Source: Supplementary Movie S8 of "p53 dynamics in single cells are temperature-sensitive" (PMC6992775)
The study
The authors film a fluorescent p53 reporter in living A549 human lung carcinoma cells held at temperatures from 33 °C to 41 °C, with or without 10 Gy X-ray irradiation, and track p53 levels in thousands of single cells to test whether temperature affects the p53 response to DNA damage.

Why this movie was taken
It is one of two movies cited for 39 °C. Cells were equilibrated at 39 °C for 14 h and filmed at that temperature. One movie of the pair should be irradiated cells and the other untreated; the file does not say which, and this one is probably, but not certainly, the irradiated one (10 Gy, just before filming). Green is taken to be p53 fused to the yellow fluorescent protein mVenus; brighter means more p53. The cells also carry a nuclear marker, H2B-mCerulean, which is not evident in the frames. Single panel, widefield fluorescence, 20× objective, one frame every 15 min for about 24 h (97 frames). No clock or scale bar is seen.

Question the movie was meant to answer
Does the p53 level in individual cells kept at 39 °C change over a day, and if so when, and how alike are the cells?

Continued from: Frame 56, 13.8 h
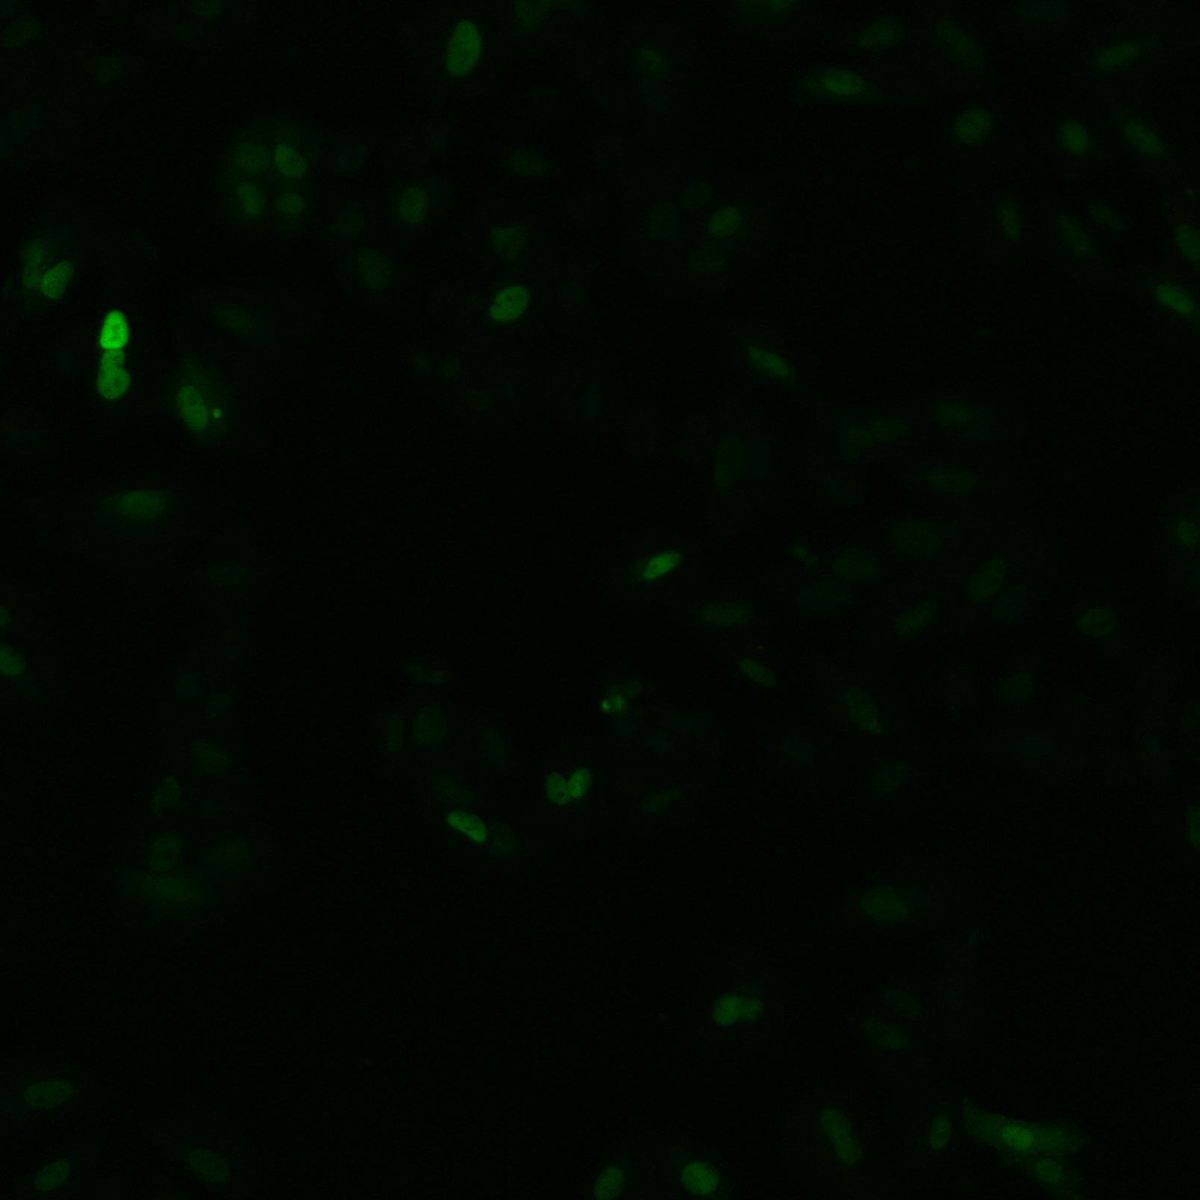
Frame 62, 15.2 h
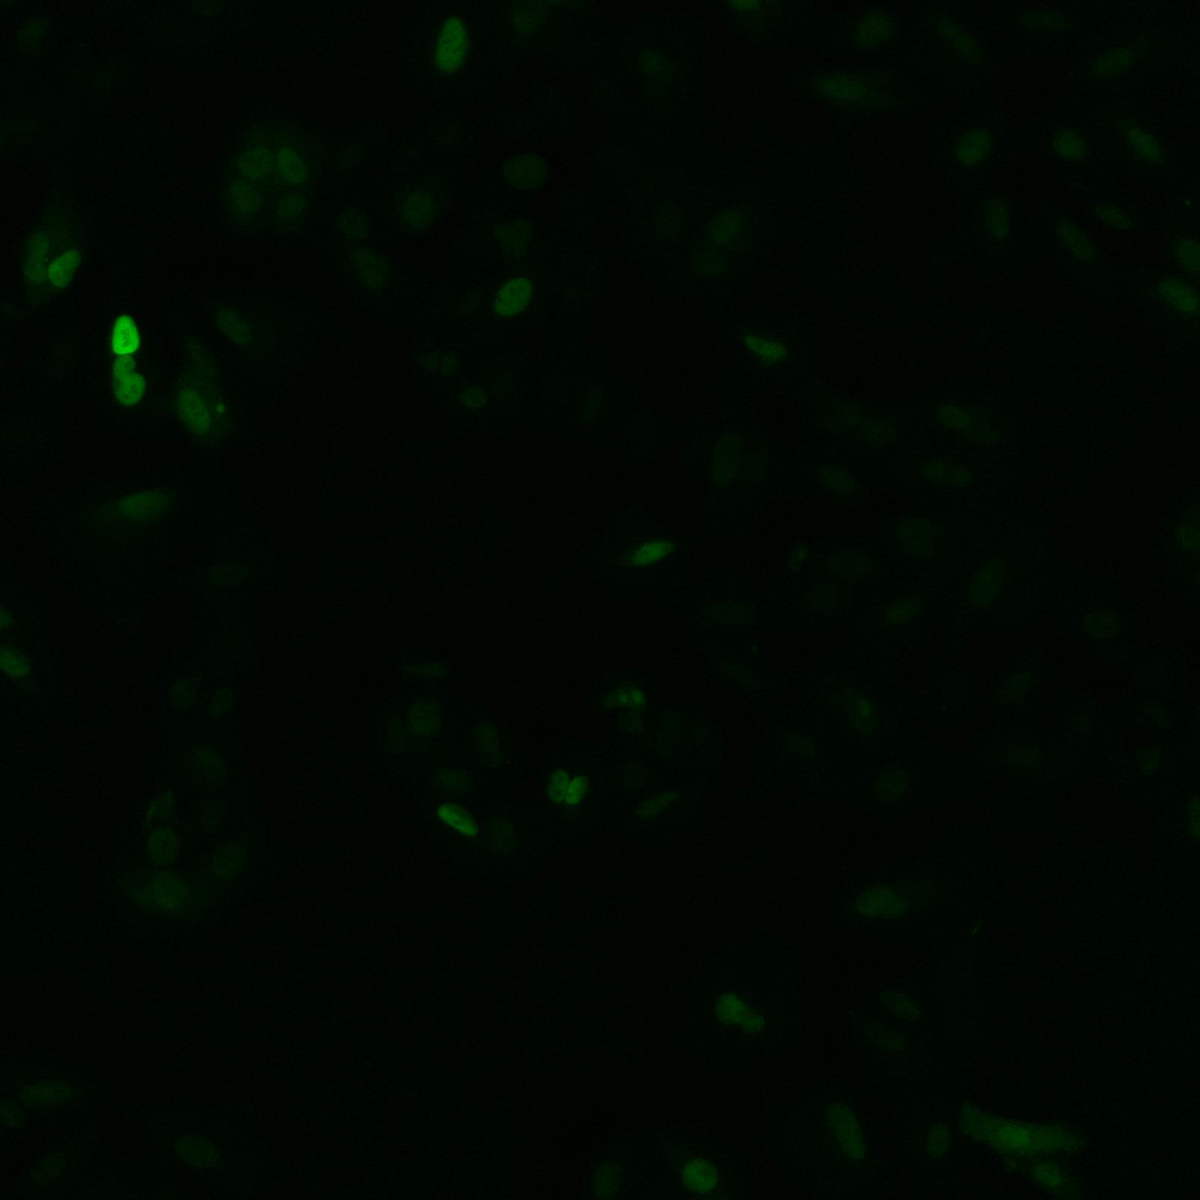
Most cells still lose p53 at 15 h, and the loss is strongest in the large island, where several nuclei that were distinct at 13.8 h sink toward cytoplasmic level. MDM2-driven destruction probably still outpaces synthesis, although defocus may contribute.

Cells between the four-cell cluster and the elongated group do the reverse: the nucleus above and beyond the brightest pair becomes compact and gains about a third, and a few very faint neighbours become discernible. This nucleus has risen and fallen every three to four hours since the start, so a weak further pulse is as likely as refocusing. No third pulse is shared across the population.

The brightest cell keeps its high p53, while its neighbour's nucleus becomes more deeply indented. The compact body beside the nearby nucleus, steady until about 12.5 h, now fades, so it is losing p53 or moving out of focus.

In the lower central island, the touching bright nuclei now appear as three or so lobes. Failed division or mis-segregation could give such shapes, but overlapping cells could look similar, and no mitosis is seen here. The dying cell retains its small bright bodies, now dimmer.

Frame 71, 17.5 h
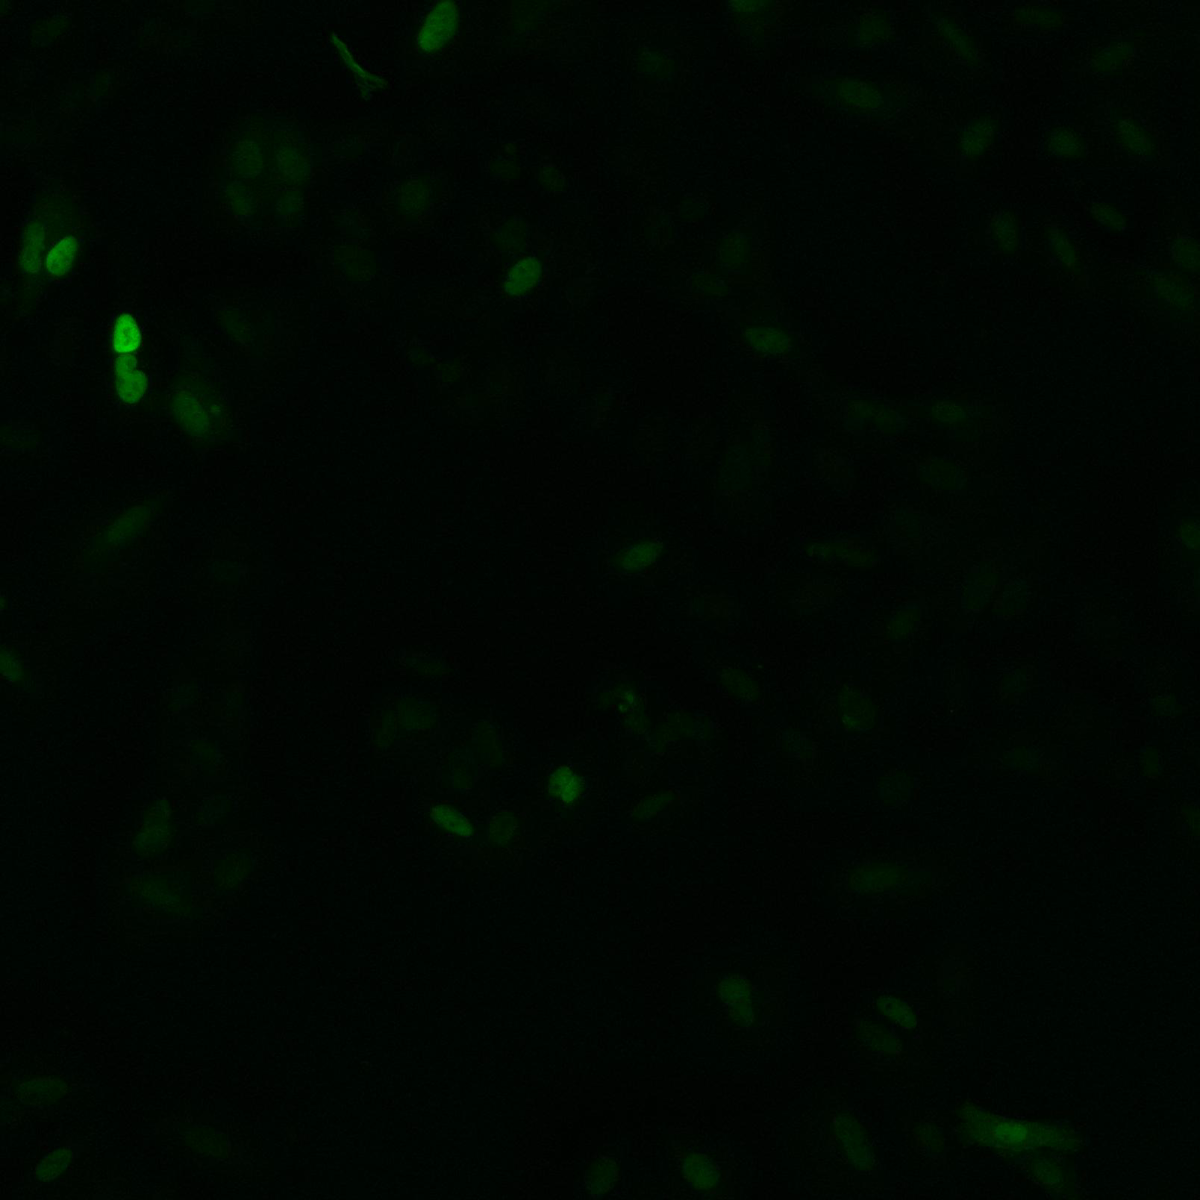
Most cells are still clearing p53 at 17.5 h: the typical nucleus loses about an eighth over this interval, and nearly half the cells lose more than that. The small gains I described at 15.2 h have not lasted. The nucleus above and beyond the brightest pair loses about a third, as a weak pulse would, and the faint cells between it and the four-cell cluster sink toward background. The elongated cell below the brightest pair and two isolated nuclei in the gap beside the large island also dim gradually, consistent with MDM2-driven destruction outpacing synthesis, though their nuclei also change shape.

One of the two adjacent nuclei above the brightest pair goes the other way, gaining about two-thirds from about 15 h, while its neighbour lags. This supports p53 loops running out of step, perhaps through unrepaired damage. A few nuclei near the lower edge also become clearer.

The brightest cell still retains high p53. In the lower central island, the lobed nucleus becomes more compact without dividing, and the dying cell's bodies fade, perhaps through degradation or defocus.

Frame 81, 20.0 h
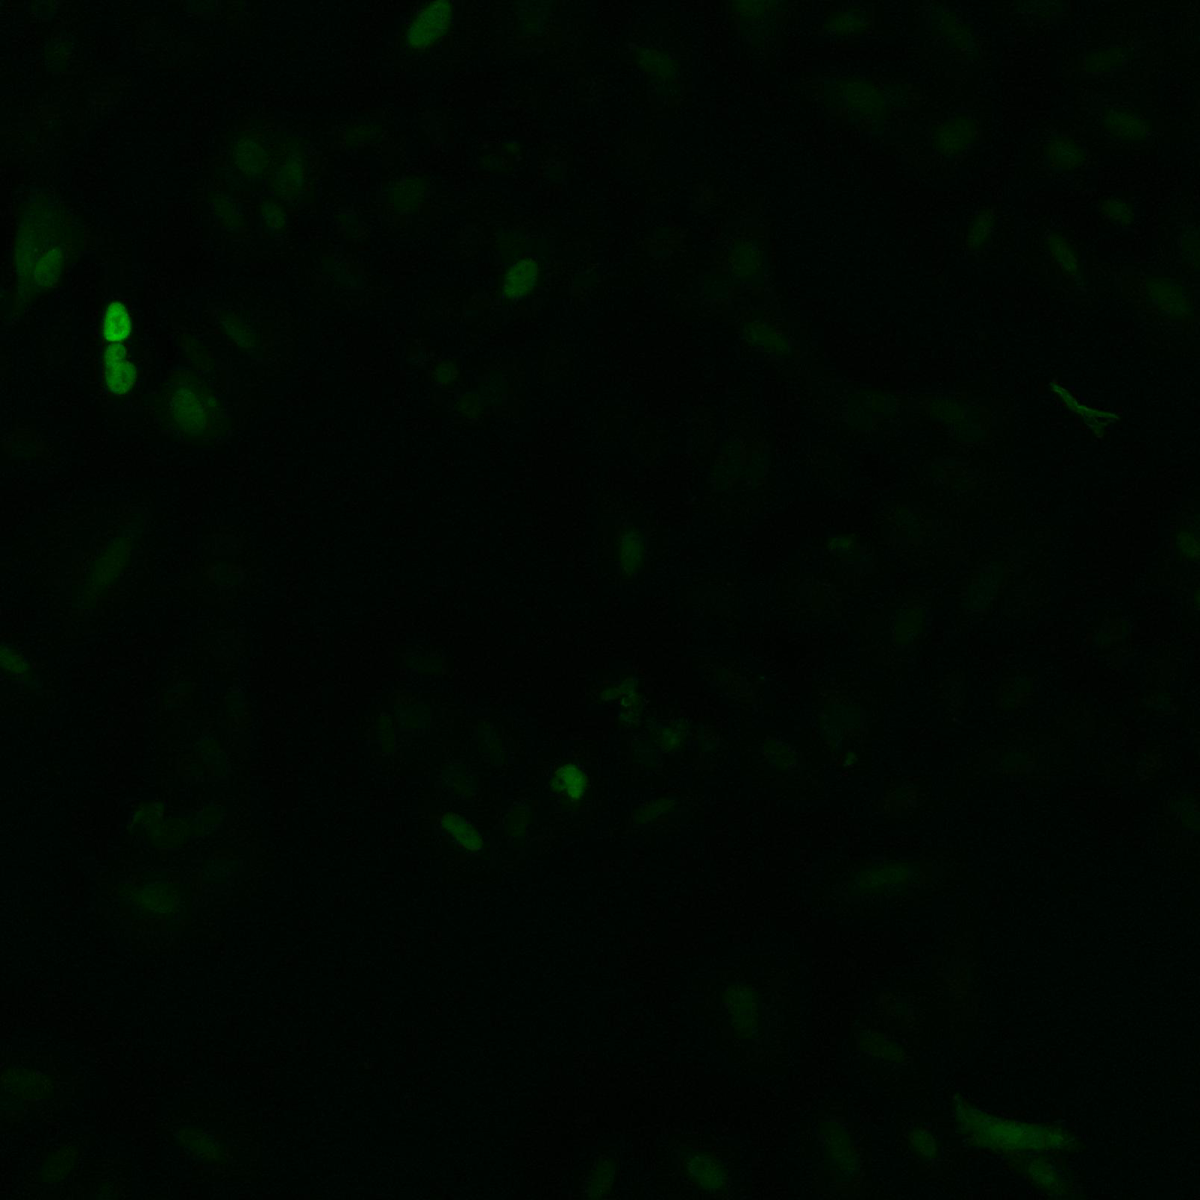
Clearance continues to outpace synthesis in most cells, and one of the late, out-of-step rises now ends. In the adjacent pair above the brightest cells, the nucleus that had been brightening holds until about 18 h, then dims to roughly half of its peak by 20 h. That rise and fall over several hours resembles an isolated p53 pulse, with MDM2 again closing the loop. Its neighbour's nucleus fades into a broad haze that surrounds both nuclei, so p53 leaving the nucleus, or cell thickening and defocus, could contribute.

The elongated cell below the brightest pair also fades, and the nuclei near the lower edge that became clearer by 17.5 h mostly dim, so that gain was brief or optical. One small nucleus beyond the brightest pair becomes slightly clearer, still without any shared third pulse.

The brightest cell loses only about a tenth while these fade, again arguing against general bleaching. Faint, partly ring-shaped remains stay visible where the dying cell was, dimmer than before 14 h, which suggests slow degradation.

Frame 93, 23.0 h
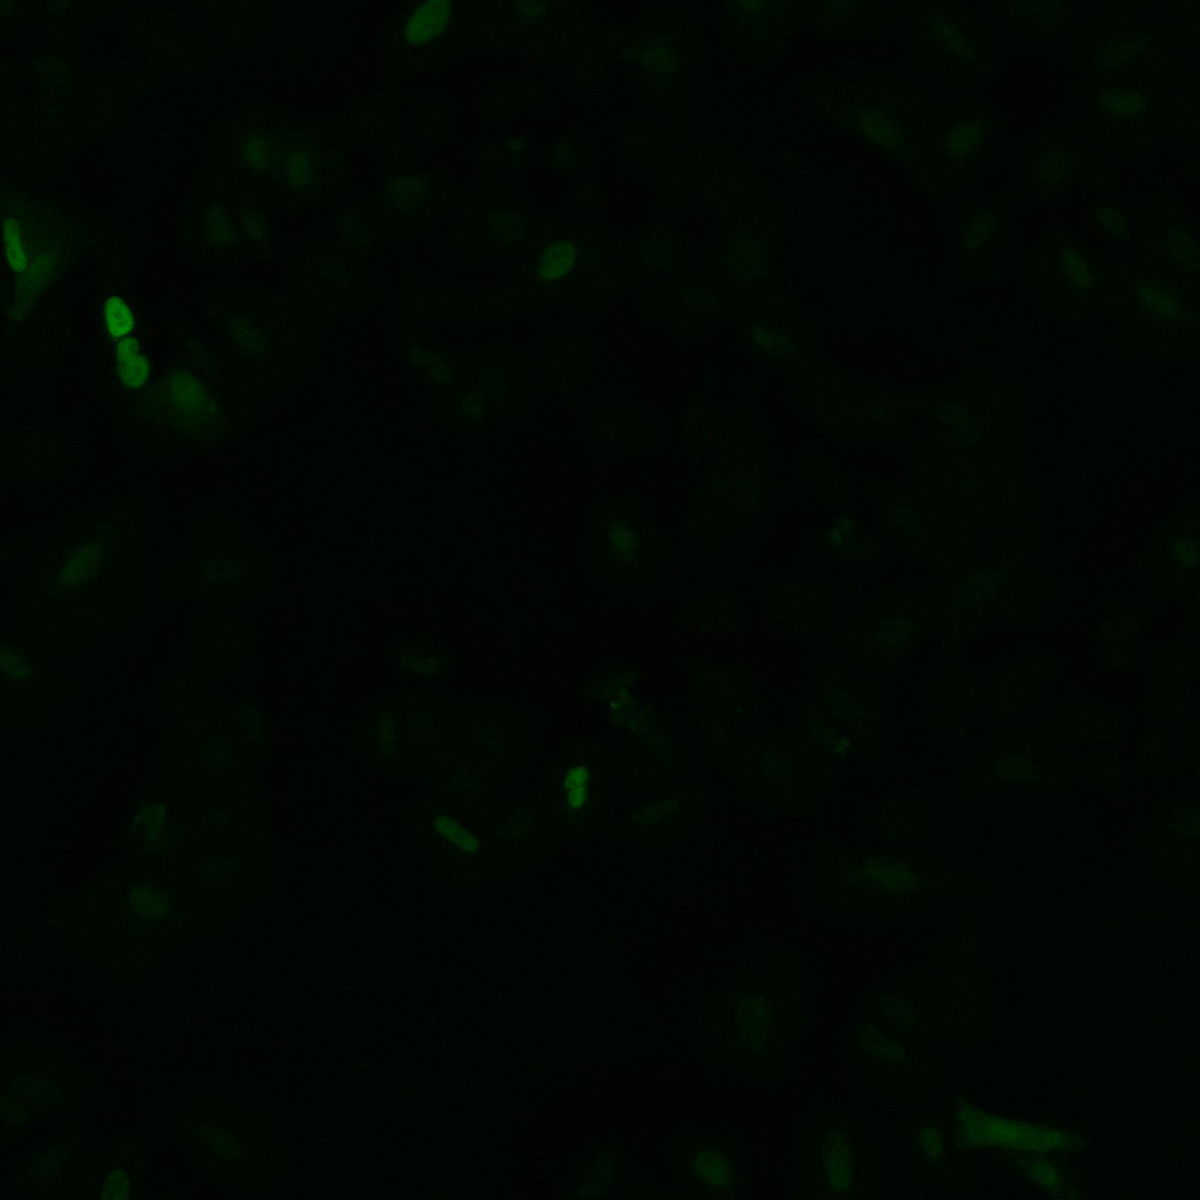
Nearly a day in, most cells hold p53 low, close to where they began, and no third shared pulse has appeared. Nuclei in the large island stay faint, so destruction probably still matches or exceeds synthesis.

The adjacent pair above the brightest cells diverges again: the nucleus that had been lost in haze emerges as a narrow, compact body from about 20.5 h and brightens through 23 h, while the one that had pulsed near 17–18 h keeps fading into the surrounding cytoplasmic signal. A p53 rise in the emerging nucleus is possible, but narrowing packs more fluorescence into the light path, so shape or focus could explain it. The other nucleus does not recover, which still suits a single late pulse there.

The brightest cell loses more than a quarter of its peak signal while its nucleus stays broad and its nucleolus-like patches stand out more, supporting slow rather than absent clearance, though flattening contributes. Its neighbour's nucleus stays constricted and also dims. The lobed nucleus in the lower central island elongates into two joined lobes; no division completes.

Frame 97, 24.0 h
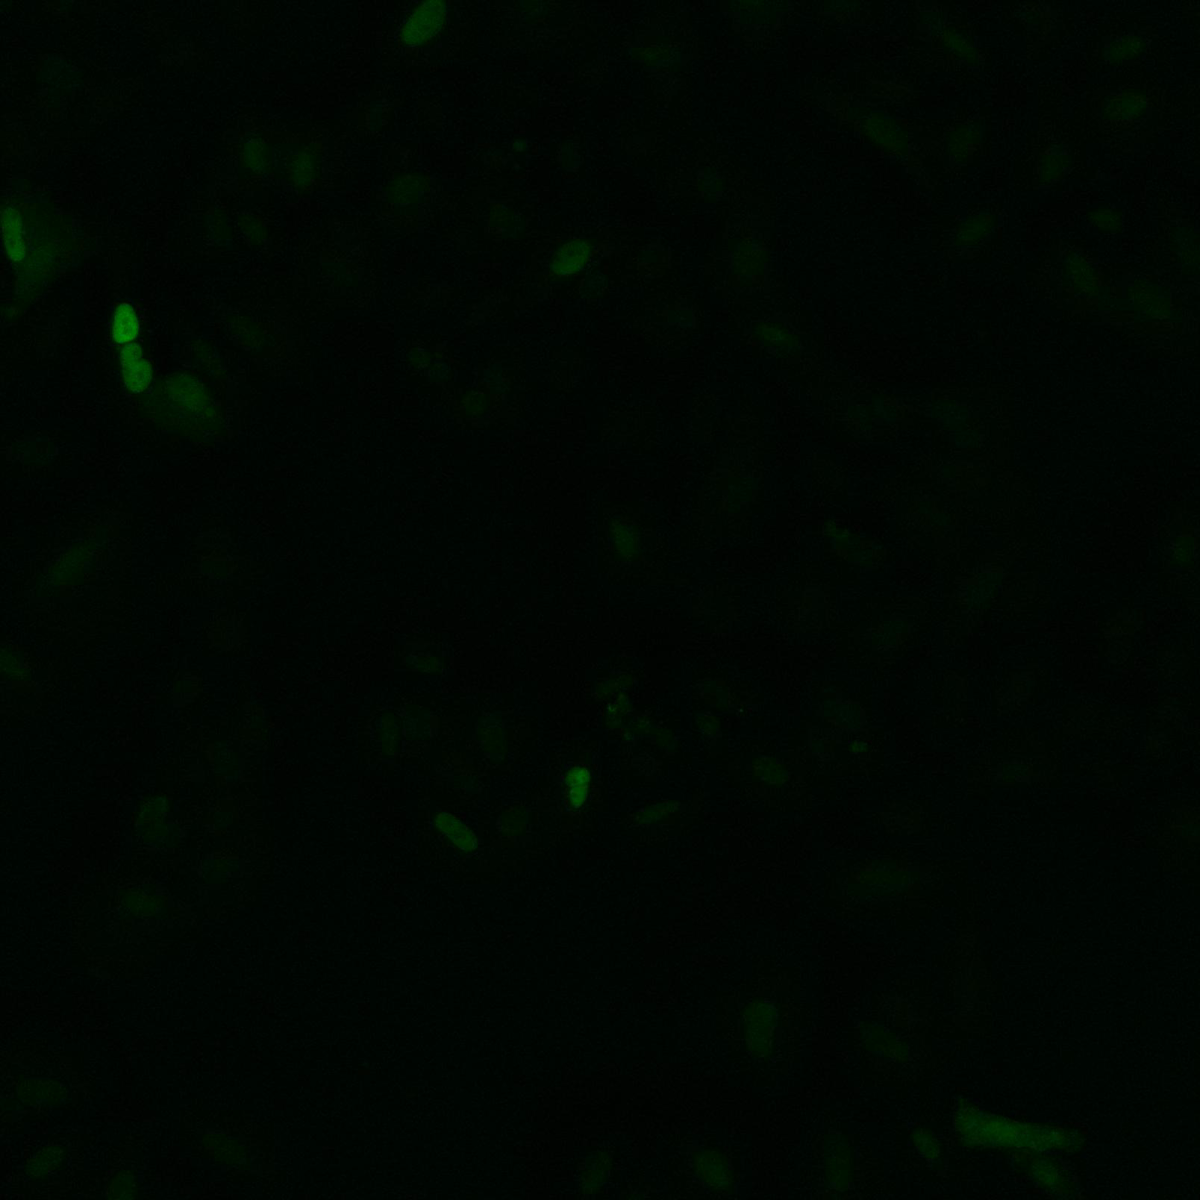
Most cells end the day holding p53 low, at about the level they started from, so destruction by MDM2 probably balances synthesis again. The elongated cell below the brightest pair fades into haze, as does a cell toward the lower right, while several faint nuclei in the lower central island become slightly easier to see. With small changes in both directions, local focus and nuclear shape explain them at least as well as p53 turnover does.

The brightest cell keeps high p53 around its nucleolus-like patches, while its neighbour's nucleus stays constricted and the lobed nucleus stays joined, so neither divides. Faint remains of the dying cell persist.

Over the day, p53 doubled or more to a shared crest at 2–2.5 h, fell to a low at about 4.5 h, rose to a second, lower and broader crest near 6–8 h, and then declined without a third shared pulse. Some cells went on pulsing out of step. This suits a damage-triggered p53 oscillator losing synchrony. Movie S7, probably the untreated partner, has dividing cells and no early surge, so irradiation is the likely trigger here, though the files do not state it.

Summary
These A549 cells make p53 continuously, and MDM2 marks it for destruction. Other work shows that DNA breaks, through ATM, weaken that destruction, and that accumulating p53 then induces MDM2 to restore it. This delayed loop can produce pulses, though the movie reports only p53.

At 0 h most nuclei barely exceeded their cytoplasm. p53 roughly doubled within 1.2 h and crested at about 2–2.5 h in most cells, then fell to a low at about 4.5 h that stayed above the start. A second shared rise followed: more than half the cells gained p53 between 4.8 and 6.0 h, reaching a lower, broader crest near 6–8 h, about four-fifths of the first. The light summed over a wide area around each nucleus showed the same two crests, so focus does not explain them. From about 9 h p53 declined slowly to near its starting level, with no third shared pulse. Some cells kept pulsing out of step, and the brightest stayed high. One cell probably died and no clear division was seen.

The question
Largely answered for this movie. At 39 °C, p53 changes over the day: a synchronous first pulse (0 to 4.5 h), a less synchronous second pulse (4.5 to about 9 h), then a slow decline with unsynchronised pulses. Most cells respond alike at first: in half of them the first peak falls within one hour (2–3 h), whereas the second spreads over about two and a half hours (6.3–8.9 h). Successive pulses in one cell are typically about 4.25 h apart, and loss of synchrony by the second pulse has been seen in another cell line (PMC11965341). Movie S7, probably the untreated partner, shows only a slow early drift, no crest at 2.5 h, and dividing cells, so irradiation is the likely trigger, although the file does not say. Movie S6, by file order probably irradiated cells at 37 °C, crests at nearly the same times (about 2.5 and 7 h), which hints that this rhythm changes little with temperature; one movie of each cannot establish that. S7 nuclei dimmed only by about a fifth after 8 h, so bleaching is unlikely to explain the whole late decline.

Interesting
1. The elongated cell below the brightest pair pulses four times, peaking near 1.2, 4.8, 8.5 and 12.2 h, about 3.7 h apart, so it slips out of phase with the majority. The total light around its nucleus follows each peak, so confidence is fairly high; its early start could reflect many breaks or fast MDM2 induction. Imaging p53 with an MDM2 reporter and 53BP1 foci would test this.

2. Two touching cells run on different courses. The brightest does not pulse: its p53 climbs to about twice the start by 7–9 h and then declines, losing over two-fifths of its peak signal by 24 h. Its faint neighbour pulses at 2.5 h, falls until about 5.5 h, then climbs to about 20 h and remains high as its nucleus becomes indented. Persistent damage or weak MDM2 induction could explain either; the courses are fairly certain, the cause is not. Adding an ATM inhibitor late would test it.

3. A compact body beside one nucleus is already present at 0 h and accompanies it all day, bright until about 12.5 h and then fading to a faint spot. It may be a micronucleus predating any response to irradiation, or a protein aggregate; confidence is low. H2B images and lamin staining would distinguish them.

4. In the lower central island, two touching nuclei appear to become a multilobed body by 15.2 h and two joined lobes at 24 h. One binucleate cell, or overlapping neighbours, is possible; confidence is low to moderate. A membrane marker and confocal stacks would decide.

